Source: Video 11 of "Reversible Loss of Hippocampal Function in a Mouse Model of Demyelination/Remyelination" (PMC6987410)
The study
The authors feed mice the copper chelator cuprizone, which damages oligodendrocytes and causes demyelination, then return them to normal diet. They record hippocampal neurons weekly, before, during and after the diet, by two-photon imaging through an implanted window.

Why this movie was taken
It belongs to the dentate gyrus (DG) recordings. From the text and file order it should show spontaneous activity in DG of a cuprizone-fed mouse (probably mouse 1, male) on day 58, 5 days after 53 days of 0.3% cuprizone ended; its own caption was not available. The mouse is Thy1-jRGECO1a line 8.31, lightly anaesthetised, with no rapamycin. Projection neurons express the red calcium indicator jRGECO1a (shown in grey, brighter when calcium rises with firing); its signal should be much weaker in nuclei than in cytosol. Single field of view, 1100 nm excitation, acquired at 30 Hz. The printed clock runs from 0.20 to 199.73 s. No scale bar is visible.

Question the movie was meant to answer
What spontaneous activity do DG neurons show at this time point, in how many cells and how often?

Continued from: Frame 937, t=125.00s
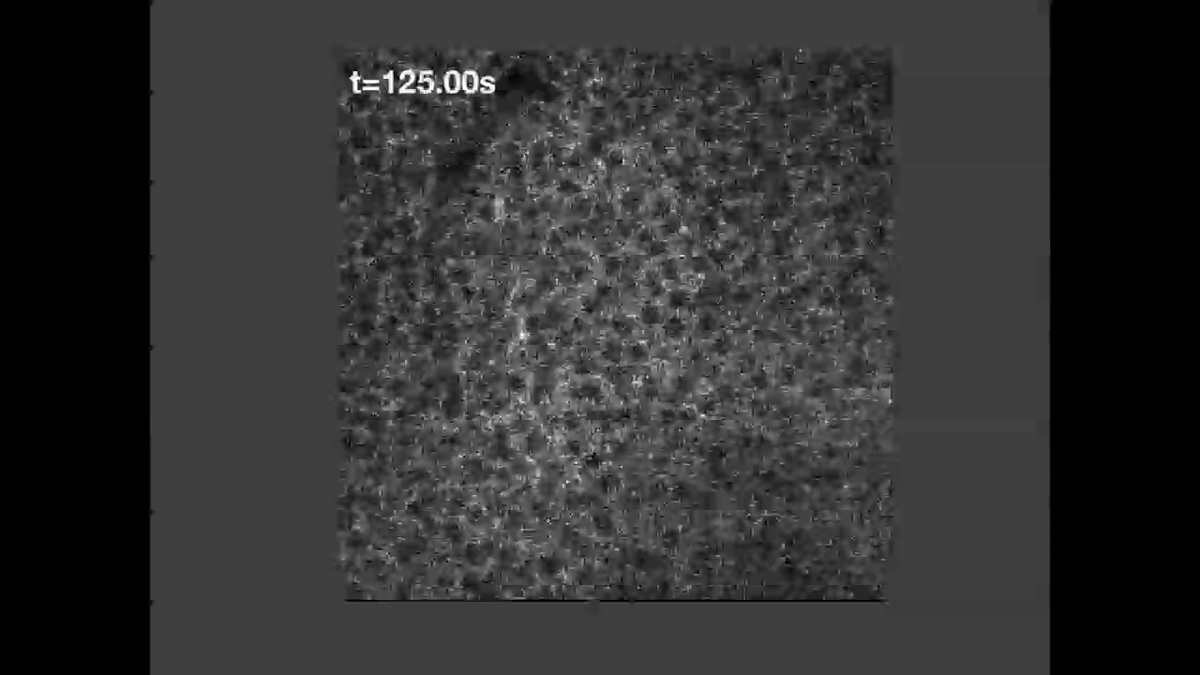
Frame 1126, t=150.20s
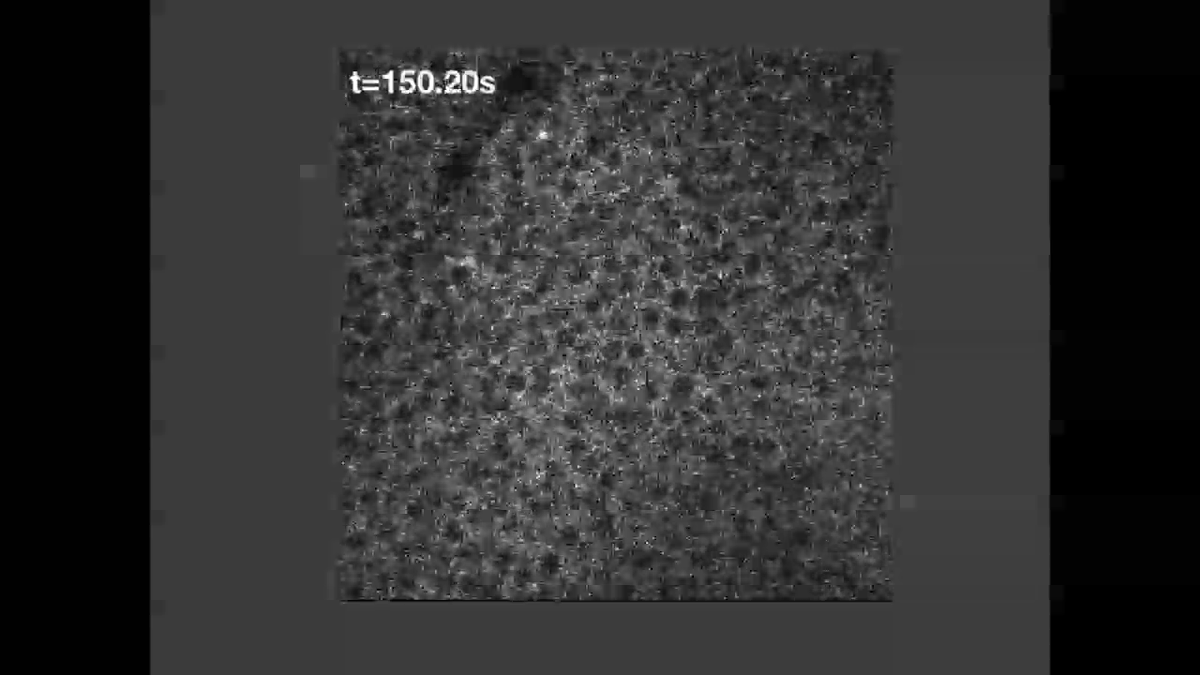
Granule cells return to about one clear transient per second, including the strongest response so far. The two narrow sites of 125.00 s are lost by 125.40 s, so they were brief calcium rises and not fixed bright processes. At 130.20 s a crescent near the vessel-side edge jumps within 0.4 s to about two and a half times baseline, at the place already active at 74.53 and 103.33 s; it takes about 1.5 s to clear, as a large burst should. Three weaker sites around it are raised too, so a small neighbouring group, or processes of one cell, may share this drive. A soma beside the vessel follows at 130.60 s and fires again at 139.80 s.

Other cells also repeat: a site near the upper vessel responds at 75.33, 135.8 and 137.80 s, and a central one at 78.13 and 143.80 s. At 146.20 s, beside the upper end of the vessel, a ring surrounds a darker centre and fades by about 147.8 s. A compact site at the vessel-side edge shares that view, but it had fired alone at 144.20 s, so the pairing may be chance.

At 150.20 s a spot beside the vessel and a patch below it are newly bright. Most cells stay dim.

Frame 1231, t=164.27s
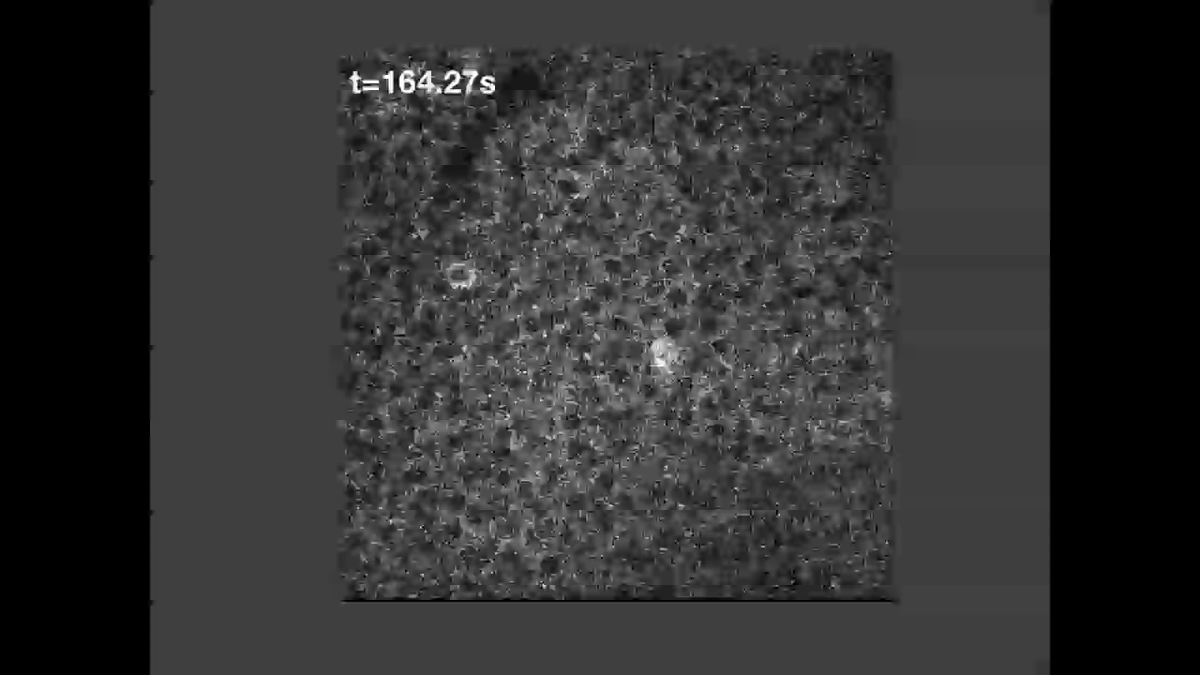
Two well-separated granule cells show somatic calcium signals together, after a busy stretch of single firing. Both 150.20 s sites are lost by 152.60 s. Then about six scattered sites light up between 154.2 and 154.6 s, more than this rate usually puts into one second, so a shared input volley is possible there. Single sites follow at 156.2 and 158.2 s. At 159.40 s a soma just below the presumed vessel more than doubles in brightness, having begun to rise 0.4 s earlier, while a compact site farther down the vessel side joins it; both are gone by 161.87 s.

At 164.27 s, below the vessel, one soma forms a nearly complete ring around a dark nucleus. In the central layer another soma-sized patch looks filled. That patch covers no dark nucleus in the resting mesh, so the focal plane probably cuts the cell above or below its nucleus. Both were already faintly raised at 163.87 s, so their calcium rose over the same 0.4–0.8 s. Shared entorhinal or mossy cell input could recruit both, but chance remains possible.

The ring lies one soma spacing below the 150.20 s patch, which did not surround this nucleus, so the patch belonged to a neighbour. Firing remains sparse.

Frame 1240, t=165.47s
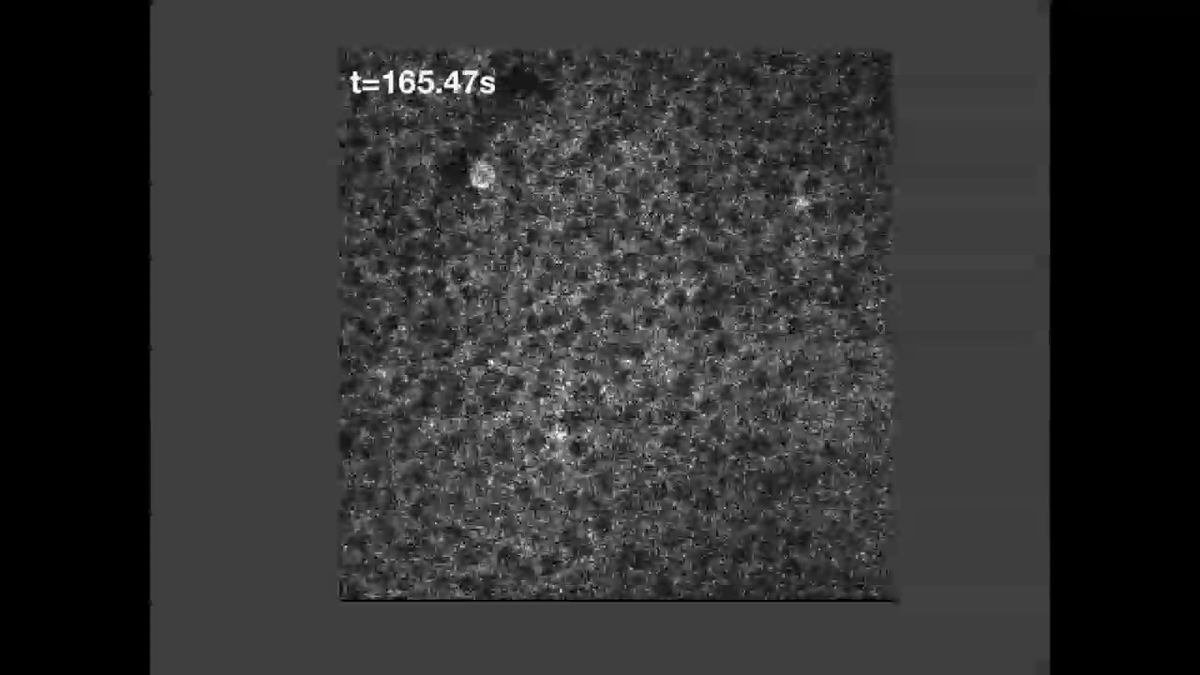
Granule cells now fire in quick succession: the earlier pair is being cleared of calcium as others, far apart, switch on. The ring-shaped soma below the vessel falls to about a third of its peak rise by 164.67 s and is near baseline by 165.47 s, while the filled central patch fades more gradually to a quarter at 165.07 s. These sub-second falls suit small bursts whose calcium is pumped out and buffered; the difference could reflect spike number or when each cell fired.

At 164.67 s a site on the vessel side lights up, and at 165.07 s two more do, one near the vessel-side edge and one on the side away from the vessel. By 165.47 s a soma beside the vessel's lower end has risen from baseline within 0.4 s to more than twice its resting brightness, and a small spot brightens in the lower central layer. That soma overlaps the crescent seen at 8.47 s, so it may be firing again; the 9.27 and 159.40 s sites lie two soma widths or more away and are other cells. The staggered onsets suggest loosely timed shared drive or independent firing, rather than one synchronous volley, with most neighbours still dim.

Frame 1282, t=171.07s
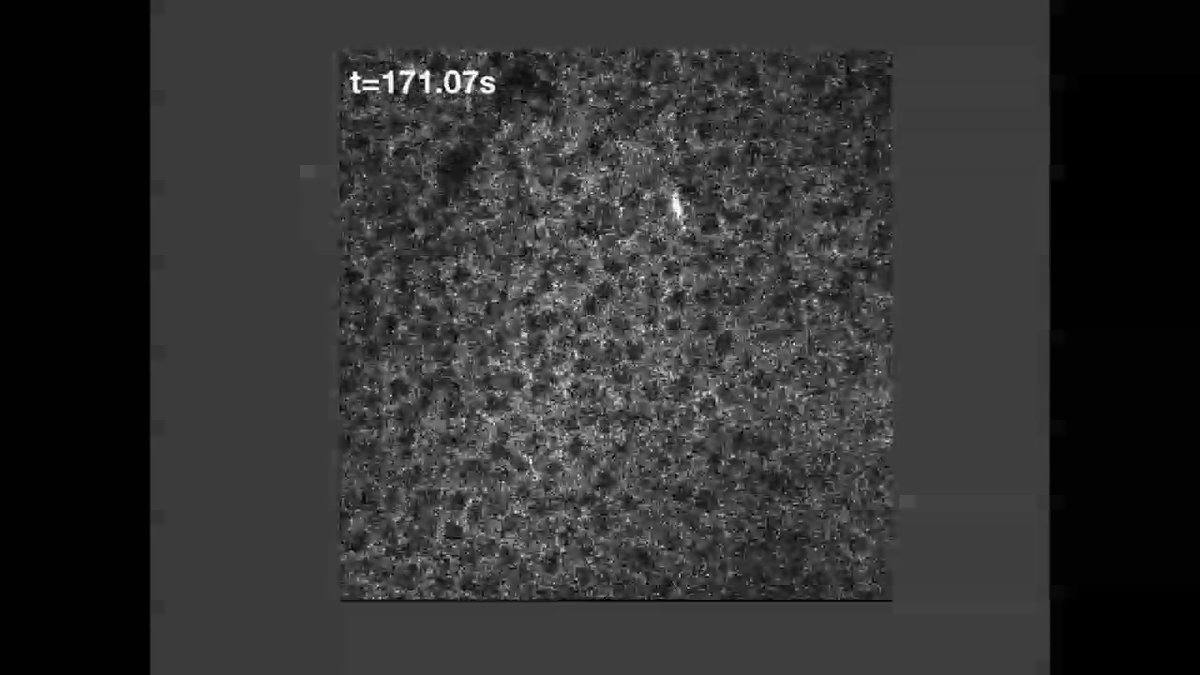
The soma beside the vessel's lower end clears its calcium slowly, a few other cells fire once, and then an earlier site fires again. That soma stays at full brightness at 165.87 s, falls to about 60% of its rise at 166.27 s and retains a faint patch until 167.47 s. The earlier pair had fallen well below peak within 0.4 s, so this cell probably fired a longer burst that loaded more calcium. The lower central spot weakens over the same period, and the site away from the vessel is lost by 165.87 s, then brightens again at 167.87 s in the same place.

The ring-shaped soma of 164.27 s also reappears faintly at 168.27 s, around the same dark nucleus, so one cell fires twice within about 4 s. A separate site below the vessel responds at 169.07 s. The layer is then near rest until 170.27 s.

At 170.67 s a narrow, elongated site in the upper central layer brightens from baseline, and at 171.07 s it is about twice its resting level. It has the same position and shape as the 40.87 s spot, so the same process or soma edge fires again, about 130 s later. Its decay is unseen.

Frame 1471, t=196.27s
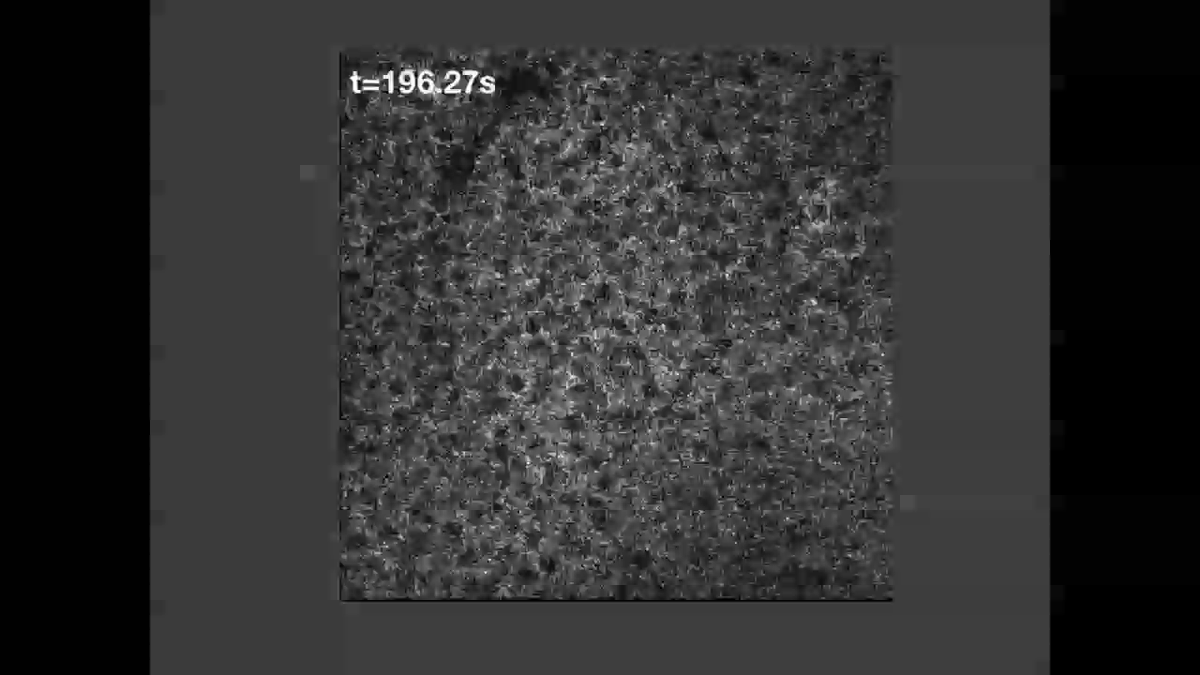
Single granule cells, or their processes, keep firing briefly at just under one clear transient per second, and several return at the same nuclei. The narrow site of 171.07 s decays over about a second and is at baseline by 172.27 s. At 175.07 s a ring below the presumed vessel surrounds the same nucleus as the 52.87 s ring, so that soma fires again. At 179.47 s a compact site low on the vessel side, already active at 173.07 s, brightens with a soma-sized patch at the far lower vessel-side corner and a small site near the vessel. At 184.67 s the soma just below the vessel that fired at 159.40 s responds once more. Further sites follow at 192.27, 193.47 and 195.47 s.

On the side away from the vessel, small spots at 187.87 and 191.87 s lie more than a soma spacing apart and belong to different cells or processes. By 196.27 s a looser patch there is a partial ring around one dark nucleus with a second spot just outside it, so it is probably one soma with a neighbour. Repetition by the same cells, while most others stay dim, suggests that a minority carries an outsized share of the activity.

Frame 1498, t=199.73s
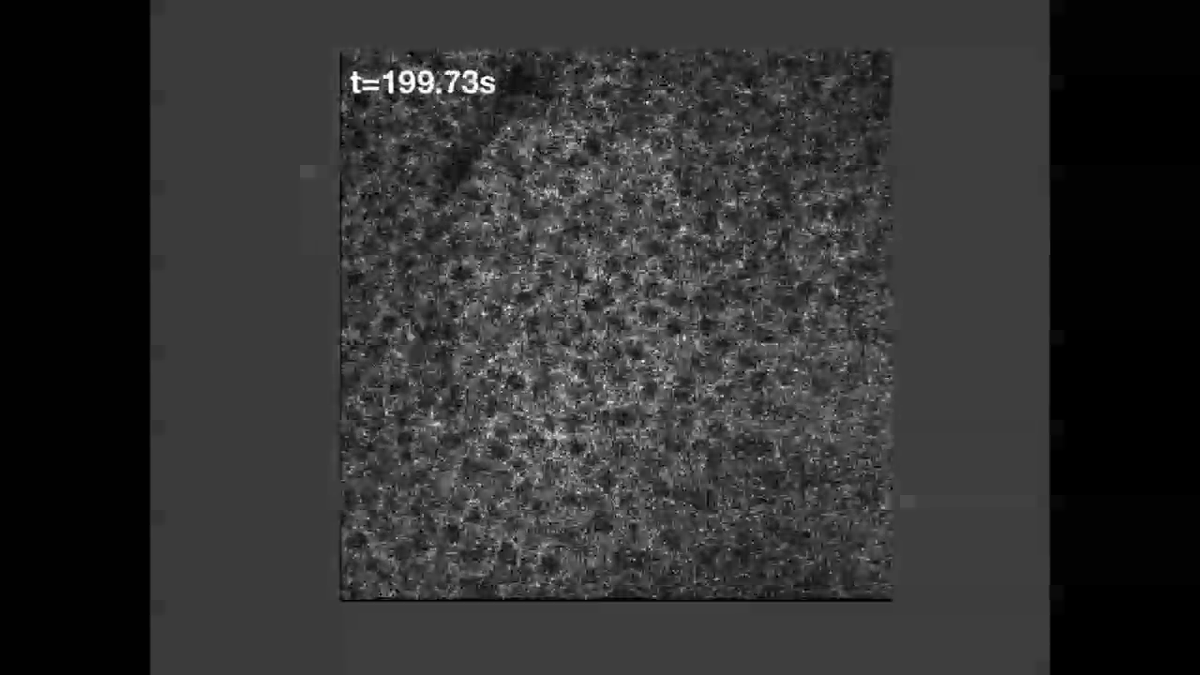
The last seconds bring a small group of brief responses, after which the layer returns to rest. On the side away from the vessel, the loose patch of 196.27 s resolves by 197.07 s into one ring around a dark nucleus. Its signal stays nearly level until 197.47 s, longer than a usual transient, and is almost lost by 198.27 s; one granule cell probably fired repeatedly for about a second, holding calcium up as pumps worked against it.

Just below the vessel, a spot at 198.67 s grows by 199.07 s into bright arcs, with a compact site about two and a half soma widths farther down, where a cell also responded at 98.13 s. A third, elongated site well across the central layer brightens in the same view. All fade markedly by 199.33 s and are near baseline by 199.73 s, as small bursts should. Shared input could time them together, but three coincident sites can also arise by chance at this rate of firing.

Over the recording, firing stays sparse for each cell, brief and scattered, with small co-active groups and no layer-wide discharge. Whether cuprizone altered this rate needs the same animal's other weeks.

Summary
Dentate granule cells rest most of the time, probably held there by negative resting potential and local inhibition. When one fires, calcium entering through voltage-gated channels brightens jRGECO1a in its thin perinuclear cytosol, then is pumped out and buffered. Most of the roughly 340 visible nuclei kept dim surroundings in any one view, yet somewhere in the layer a clear transient occurred about once per second throughout. A typical one rose within 0.4–0.8 s, fell to half its peak by 0.4 s later and was near baseline in about 1.5 s. Complete or partial rings showed somatic firing at 9.67, 18.07, 52.87, 67.33, 80.13, 146.20, 164.27, 175.07 and 197.07 s. The strongest responses came at 67.33, 130.20, 143.80, 159.40 and 165.47 s. Several places fired repeatedly. Small groups coincided, for instance at 78.93, 154.2–154.6 and 199.07 s, but no view showed a layer-wide discharge.

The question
Largely answered for activity bright enough to exceed the noise. About 190 transients stand out in 200 s, from about 130 distinct sites; opposite excursions of the same size almost never occur, so few are noise. Spread over about 340 nuclei this is roughly 0.2 per cell per minute. It is a lower bound, because weak single-spike events would be lost, and not every site can be assigned to a soma. In awake resting mice with another indicator, granule cells averaged 1.4 events per minute (PMC7987346), but indicator, threshold and anaesthesia differ. Coincidences of two or more sites per view were within the chance range for independent timing; groups of three or more were slightly more common (9 views, against 1–7 expected).

Measured the same way, mouse 1's DG films gave about 220 events before the diet and only 17 on day 53, in different fields, although a rise of typical size would usually have been detected on day 53. If this recording is that mouse on day 58, activity had returned towards the earlier count. One film per time point, with differing brightness, cells and probably depth of anaesthesia, cannot show that cuprizone or its withdrawal caused this.

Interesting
First, a minority of cells seems to fire repeatedly. Seventeen sites were active three or more times, where scattered firing at the same density would give about 6 (range 2–10). Clear cases are the ring below the vessel (52.87, 175.07 s), the soma just below the vessel (159.40, 184.67 s), the ring at 164.27 and 168.27 s, and the narrow site at 40.87 and 171.07 s. Confidence is moderate, since some sites may hold two adjoining cells; traces per nucleus, matched across weeks, would test it.

Second, the low count on day 53 against the high count here suggests that dentate output may be suppressed late in the diet and recover within days, faster than full remyelination would be expected. Granule cell axons are unmyelinated (PMC3540408), so an effect on the perforant path, on interneurons or of copper chelation itself is as plausible as slowed conduction in granule cells. Confidence is low; repeat recordings of the same cells at matched anaesthesia would decide.

Third, the central soma at 164.27 s and the vessel-side soma at 165.47 s look filled rather than ring-shaped. Neither covers a dark nucleus at rest, so the focal plane probably misses the nucleus. Nuclear filling from poor cell health is less likely, as none was reported in these transgenic lines (PMC6181368). Confidence is moderate; a z-stack with a nuclear stain would decide.

